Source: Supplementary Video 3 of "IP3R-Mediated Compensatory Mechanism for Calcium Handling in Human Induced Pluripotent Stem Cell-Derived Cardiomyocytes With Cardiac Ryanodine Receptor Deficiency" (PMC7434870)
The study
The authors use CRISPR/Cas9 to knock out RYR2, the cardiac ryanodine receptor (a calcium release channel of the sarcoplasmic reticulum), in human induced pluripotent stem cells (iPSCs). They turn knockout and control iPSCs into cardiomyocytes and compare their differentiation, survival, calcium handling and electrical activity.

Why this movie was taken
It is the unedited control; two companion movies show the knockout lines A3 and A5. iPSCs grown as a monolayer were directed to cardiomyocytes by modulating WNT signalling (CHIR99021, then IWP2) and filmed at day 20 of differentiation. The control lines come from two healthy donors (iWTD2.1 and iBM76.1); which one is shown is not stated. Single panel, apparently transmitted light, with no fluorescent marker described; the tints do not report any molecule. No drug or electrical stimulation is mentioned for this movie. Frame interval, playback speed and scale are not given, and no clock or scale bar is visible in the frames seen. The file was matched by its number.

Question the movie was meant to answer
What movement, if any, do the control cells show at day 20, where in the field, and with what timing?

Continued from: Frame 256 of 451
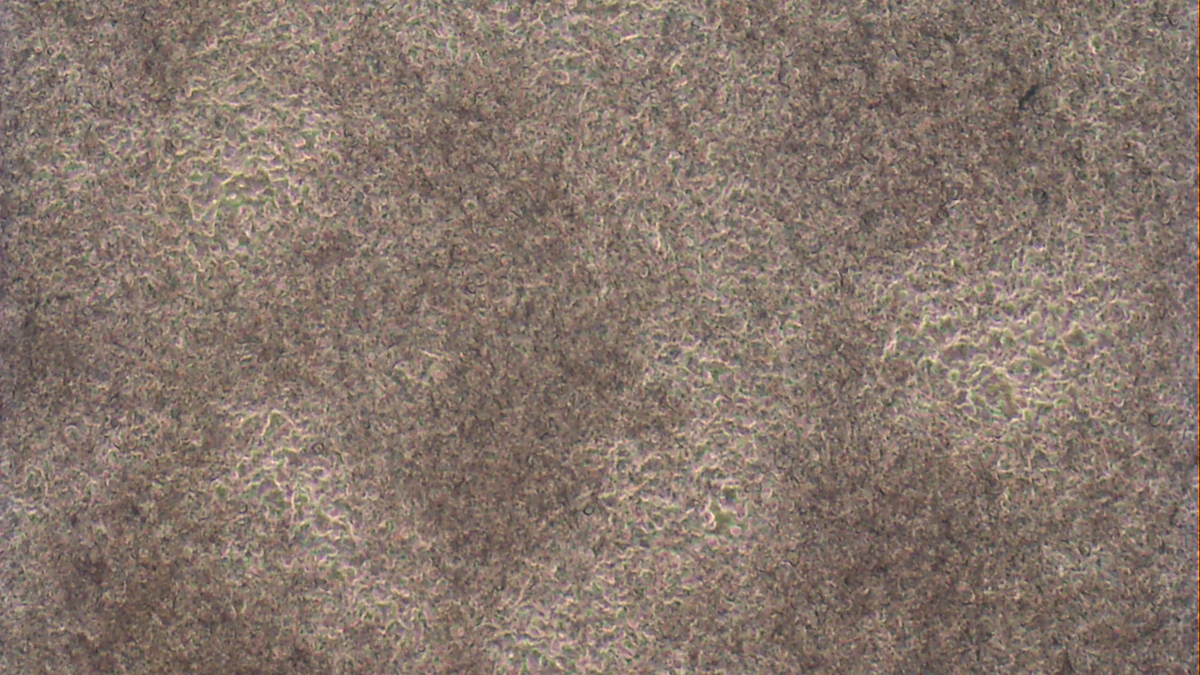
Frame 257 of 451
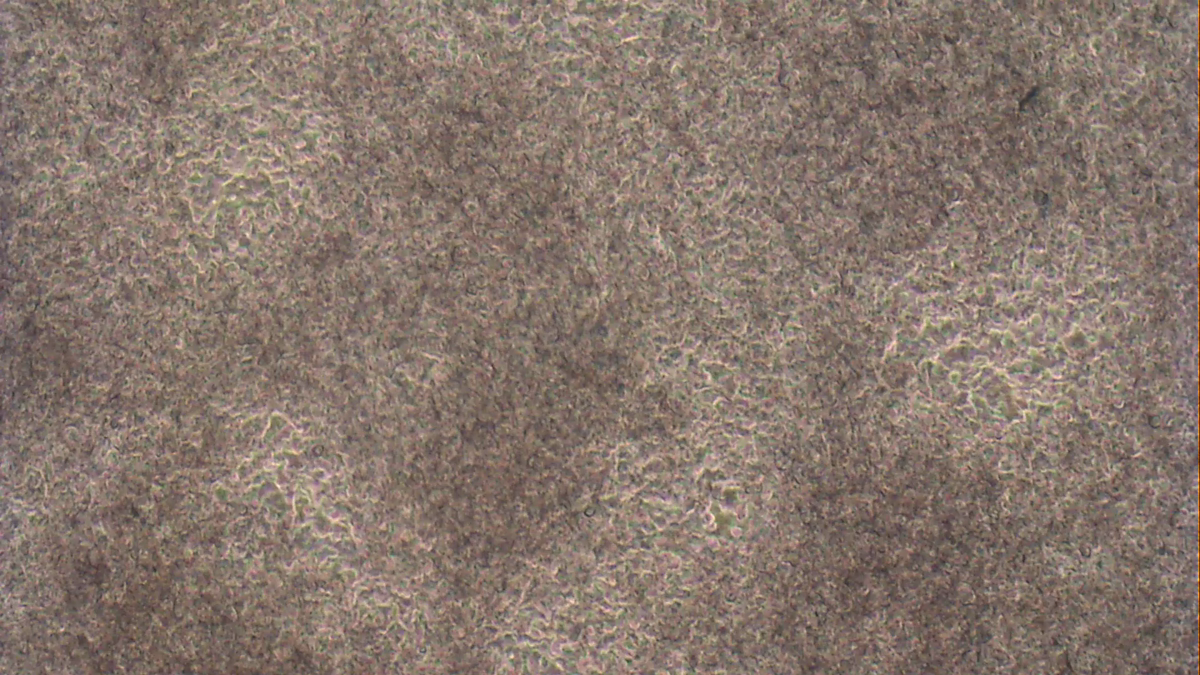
The sheet is contracting. In this single frame the pull that had just started grows about fourfold, and nearly every region is displaced toward the pale island below the central strand, by close to a fifth of one percent of the field width. The strand and the islands' cell outlines move with it, and the fine texture of the dense tissue is redrawn.

An action potential has probably just triggered calcium entry and RYR2 release in coupled cardiomyocytes, and myosin is developing force. In the best-coupled sheets, known from other work, excitation spreads quickly, which could explain why separated regions begin together. A connected layer would also drag passive regions along within moments, so simultaneous movement is not proof of simultaneous activation.

The onset comes 46 frames after the previous one, continuing the regular rhythm. The displacement is shared in direction but unequal in size from place to place, which supports real strain in the tissue rather than a refreshed image.

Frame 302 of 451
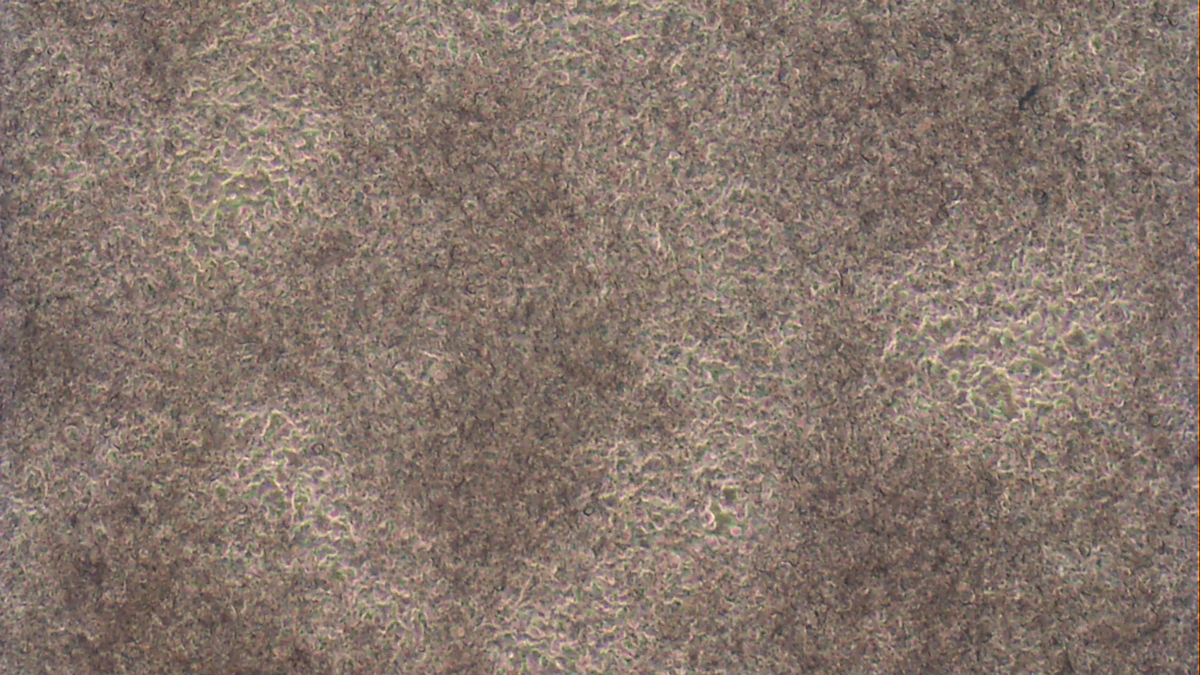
The sheet completes the contraction, rests, and starts its next one at frame 302. The first pull is greatest at about 260, and the tissue then swings back through rest near 263. The opposite displacement is largest at 268 to 270, when outlines in the paler tissue beside the strand are drawn differently and the strand lengthens. From 271 it recoils, and by 279 the resting shape is nearly restored. It holds until 301, when a barely measurable movement appears, followed at 302 by a clear step toward the pale island below the strand.

Myosin has probably shortened cells in some regions while others yielded, then the balance reversed as calcium was cleared at different times or as tissue beyond the view pulled back. Recordings of other spontaneously beating sheets show contraction starting at several sites although excitation travels one way, with some central tissue probably stretched passively [PMC7511828]. A similar division of labour could produce the two swings here.

The new onset comes 46 frames after the last, so the rhythm continues without a missed beat.

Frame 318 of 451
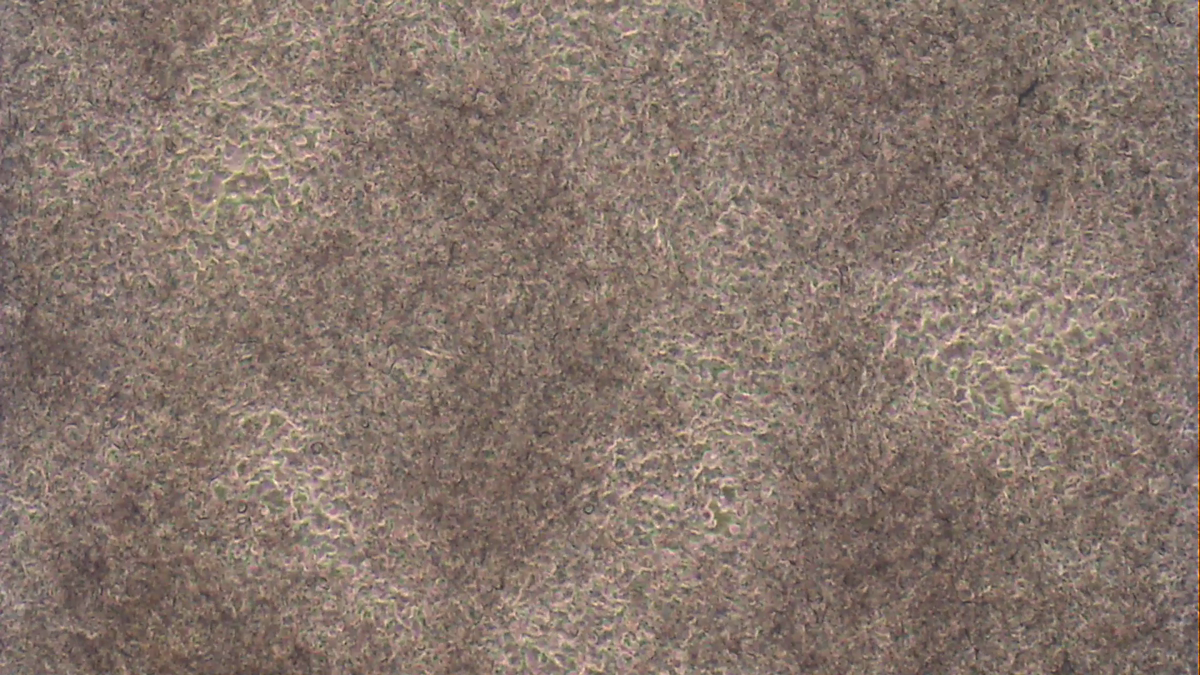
The sheet runs through most of its seventh contraction and is already relaxing at the end. The pull that began at 302 is greatest at 305 to 306, toward the pale island below the strand. The tissue swings back through rest at about 309 and is drawn furthest the other way at 313 to 315. By 318 about two thirds of that second displacement remains. The strand's longer, finer streaks and the sharpened outlines beside it appear during this opposite swing, so they mark the later part of the beat rather than its start.

Myosin activated by L-type entry and RYR2 release would account for the first pull. In the later part, local cells are probably relaxing or yielding while other regions still pull, which stretches the tissue around and below the strand. Stretch, rather than local shortening, is therefore the better reading of the lengthened strand.

Separated regions move within the same beat, which fits electrical coupling, passive linkage through the sheet, or both. The layer ends close to where it began because it is attached and elastic, not because it failed to move.

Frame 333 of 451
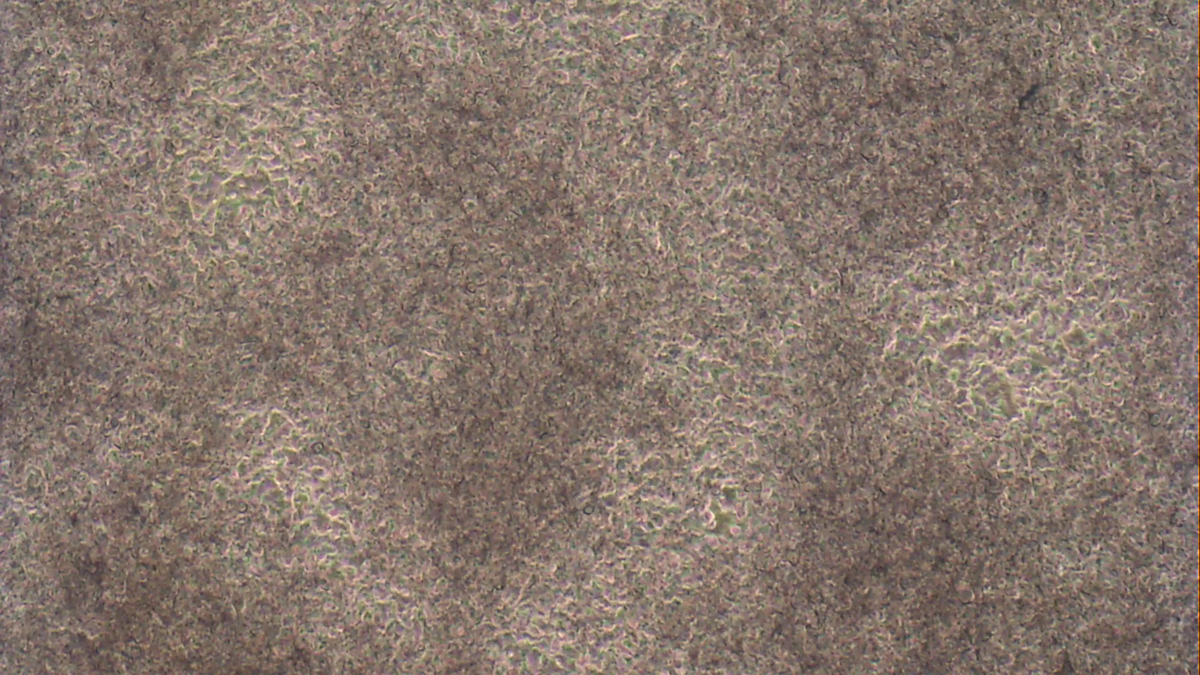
The sheet finishes relaxing from the contraction that began at 302. The displacement left at 318 falls to about a quarter by 321, and the tissue is nearly at rest by 325. As it recoils, the central strand draws back into its short, compact form and the curved outlines beside it lose their sharp relief. From about 325 to 333 the pattern hardly changes.

SERCA and the sodium-calcium exchanger would by now have cleared most of the calcium released through RYR2 or admitted from outside, so myosin detaches and stretched attachments restore the resting shape. That leaves the sheet in diastole.

Counted from its first step, this beat lasted about 23 frames, roughly half of the cycle. The onset was brief, about 4 frames to the first peak, and the rest of the beat much slower, which matches the usual cardiac asymmetry of fast release and slower clearance. Because the tissue reversed direction partway, the duration reflects several regions acting in turn and should not be read as the relaxation time of one cell.

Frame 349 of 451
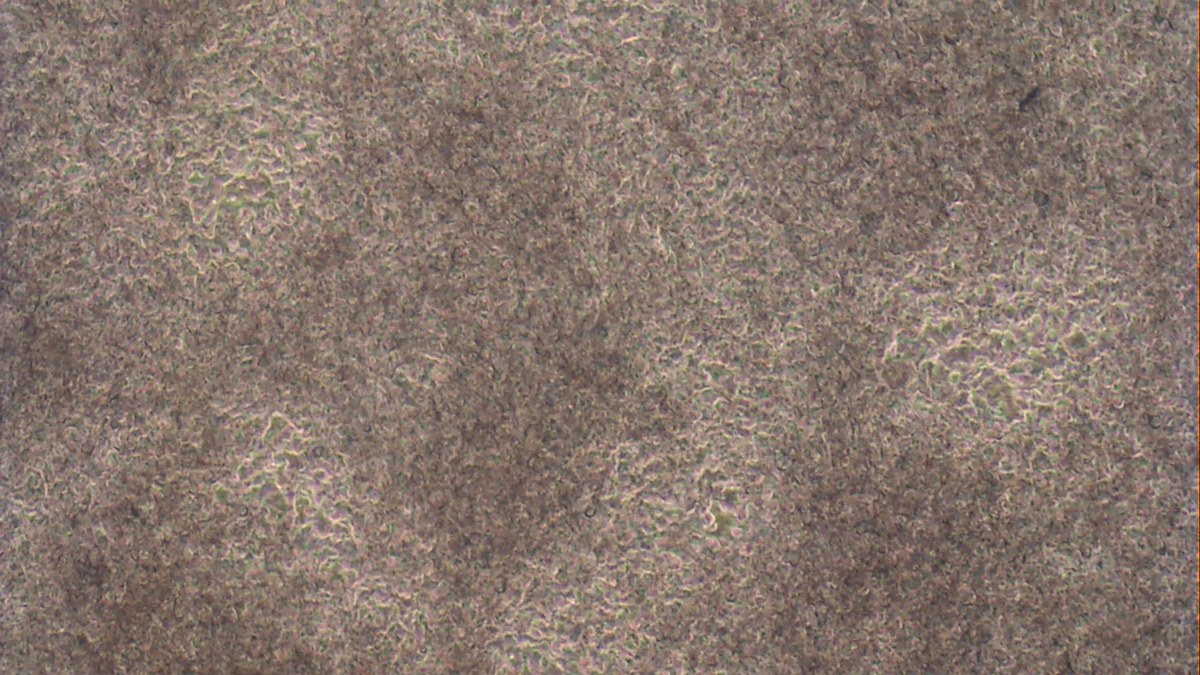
The sheet rests until about frame 345, then contracts again and is near the peak of its first pull by 349. A barely measurable shift at 346 becomes a clear step at 347, and by 349 the whole field is displaced toward the pale island below the central strand by nearly a quarter of one percent of the field width. Fine texture in the dense tissue softens, and dark, rounded cells become distinct in the dense tissue and near the large pale island.

L-type entry and RYR2 release have probably just activated myosin across coupled cells. The rounded shapes appearing at several sites suggest that shortening also thickens or lifts cells, so part of the movement is likely to be vertical and is not captured by sideways displacement. Some of these cells may be squeezed by neighbours rather than contracting themselves.

The step at 347 comes 45 frames after the one at 302, keeping the rhythm. The complete stillness before it shows that the sheet is mechanically relaxed between beats, with no smaller twitch in the interval.

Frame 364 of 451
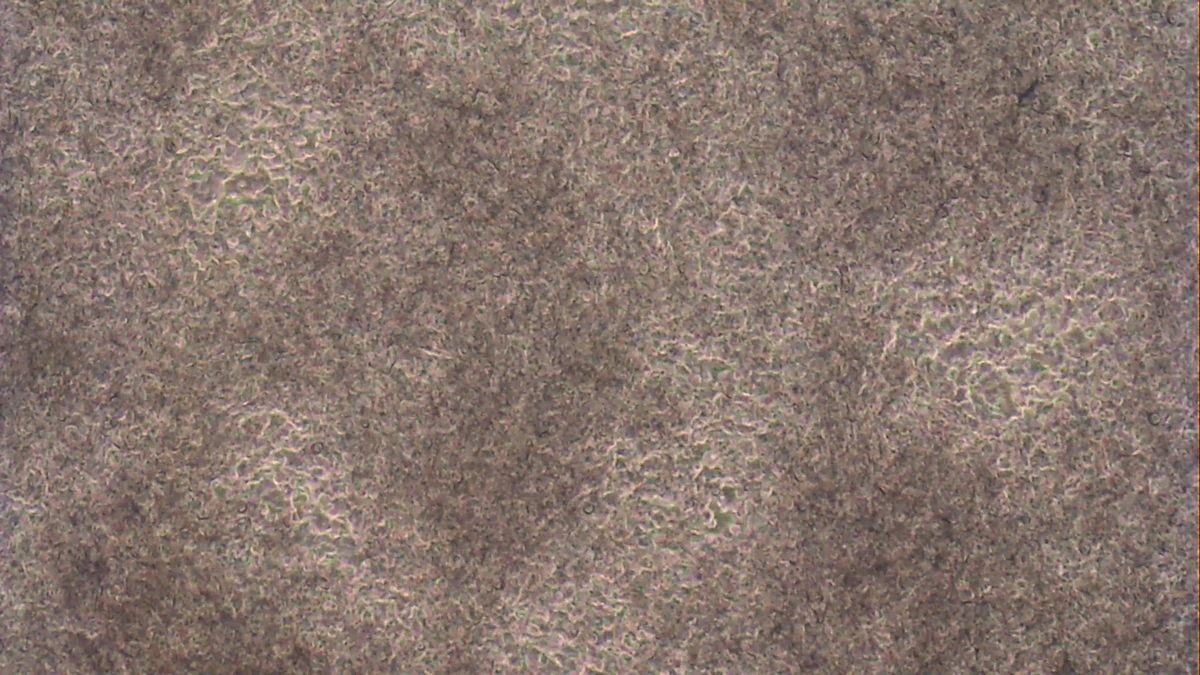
The sheet passes from the peak of its first pull into the opposite swing and begins to recoil. The displacement toward the pale island below the strand is held from about 349 to 352, then falls, and the tissue crosses its resting position near 355. It is drawn furthest the other way at about 361, when the strand shows a fine tail and outlines beside it become newly distinct. By 364 more than a third of that second displacement has been recovered, and the dark, rounded cells near the large pale island are less distinct.

The plateau is probably when myosin force is greatest and balanced by the stretched attachments. The reversal means that the balance between regions has changed: cells that shortened first may be relaxing as SERCA lowers their calcium, while others, possibly outside the field, still pull. Stretch around the strand during this swing supports that reading.

The altered outlines therefore mark a later phase of one beat, not a new onset, and the softened texture at 349 was part of the contraction itself.

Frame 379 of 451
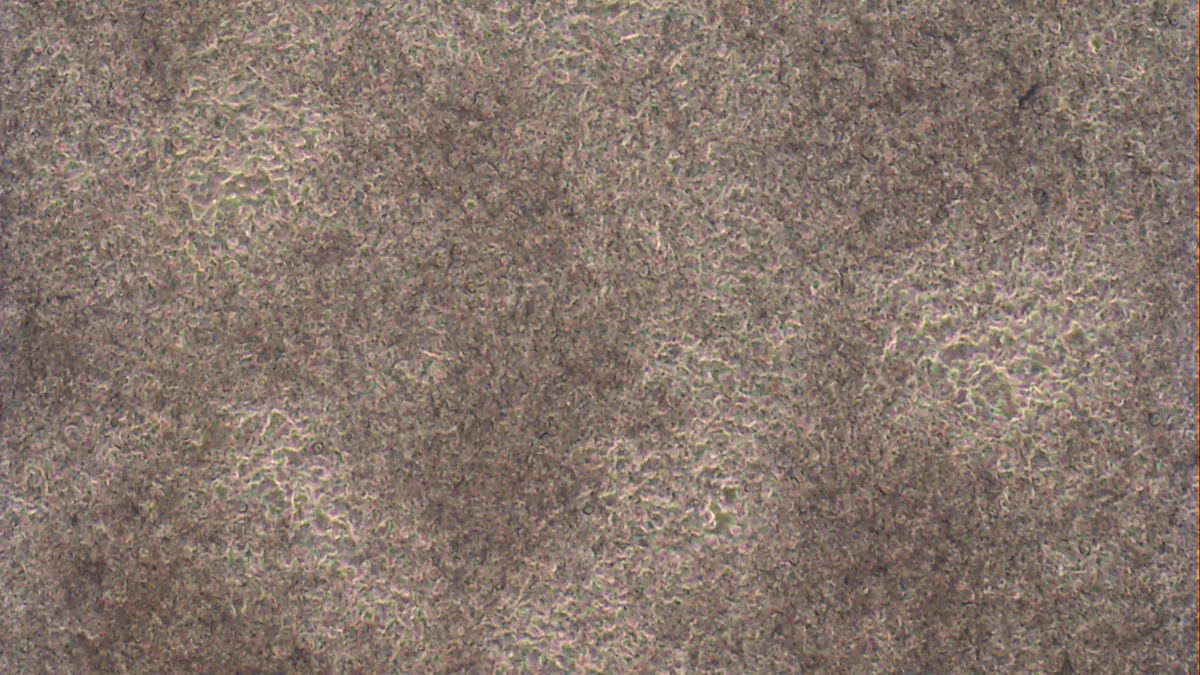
The sheet completes its eighth relaxation and rests. The displacement remaining at 364 falls to about a quarter by 367, and by 371 the tissue is nearly still. The bright cell borders beside the central strand lose their sharp relief and the strand returns to its short, compact form. From there to 379 the pattern barely changes, and the strand, the gaps near it and the pale islands are where they were before the beat.

SERCA and the sodium-calcium exchanger would by now have cleared the calcium that entered or was released through RYR2, so myosin lets go and elastic attachments restore the resting shape. The gaps that persist are part of the resting architecture, not unrelaxed deformation.

From the first step at 347 the beat lasted about 23 frames, the same as earlier ones. Such constant duration and complete recovery suggest that excitation and calcium clearance are stable from beat to beat, at least within what displacement can show; small changes in calcium would pass unseen.

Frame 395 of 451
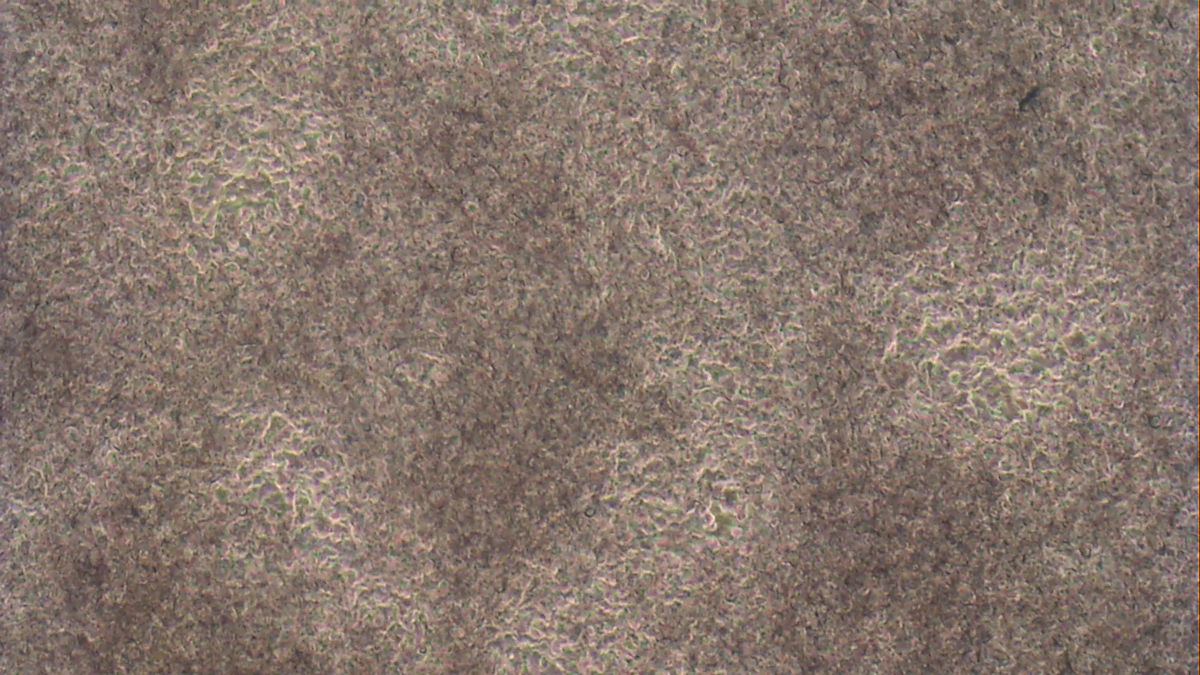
The sheet rests in its relaxed shape until 392 and then begins its ninth contraction. During the rest the central strand, the gaps beside it and the cells of the neighbouring islands stay put, as expected in diastole with low cytosolic calcium and RYR2 mostly closed. At 393 the whole field steps toward the pale island below the strand, and by 395 the pull has tripled, to about a fifth of one percent of the field width. The strand fades as it moves, fine texture softens, and a dark, rounded cell becomes distinct beside the large pale island.

An action potential has probably triggered calcium entry and RYR2 release in coupled cardiomyocytes, and myosin is shortening them. The softening is part of that contraction: it accompanies a shared, directed displacement and probably comes from cells thickening or tilting as they shorten.

The onset comes 46 frames after the one at 347. Passive regions may be moving as well, since force passes through the connected sheet almost at once.

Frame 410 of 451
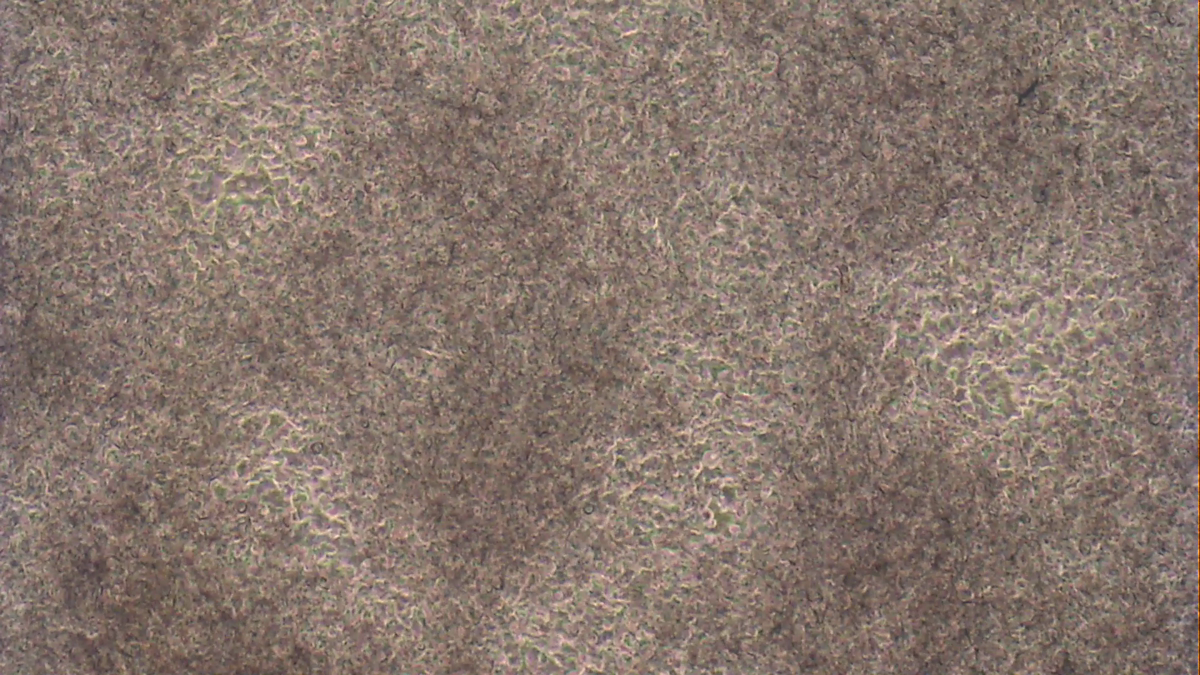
The sheet passes the peak of its ninth contraction, reverses, and is beginning to recoil at the end. The first pull is greatest at 396 to 397, and the tissue swings back through rest at about 400. By 403 it is already displaced the opposite way, and this second swing is largest at 406 to 407, when the strand draws out into finer streaks and an arc of outlines sharpens beside it. By 410 roughly a third of that displacement has been recovered, although the arc persists.

Calcium entry amplified by RYR2 has probably activated myosin across the sheet, and the later swing probably reflects uneven timing or strength among regions. Tissue around and below the strand is stretched in this phase, so its new outlines likely mark cells being pulled rather than cells starting to contract.

The softening at 393 to 395 was the beginning of this beat, and the reshaping from about 403 its later half. The two phases keep the same order and delay as in earlier beats, which suggests a fixed mechanical layout in the culture.

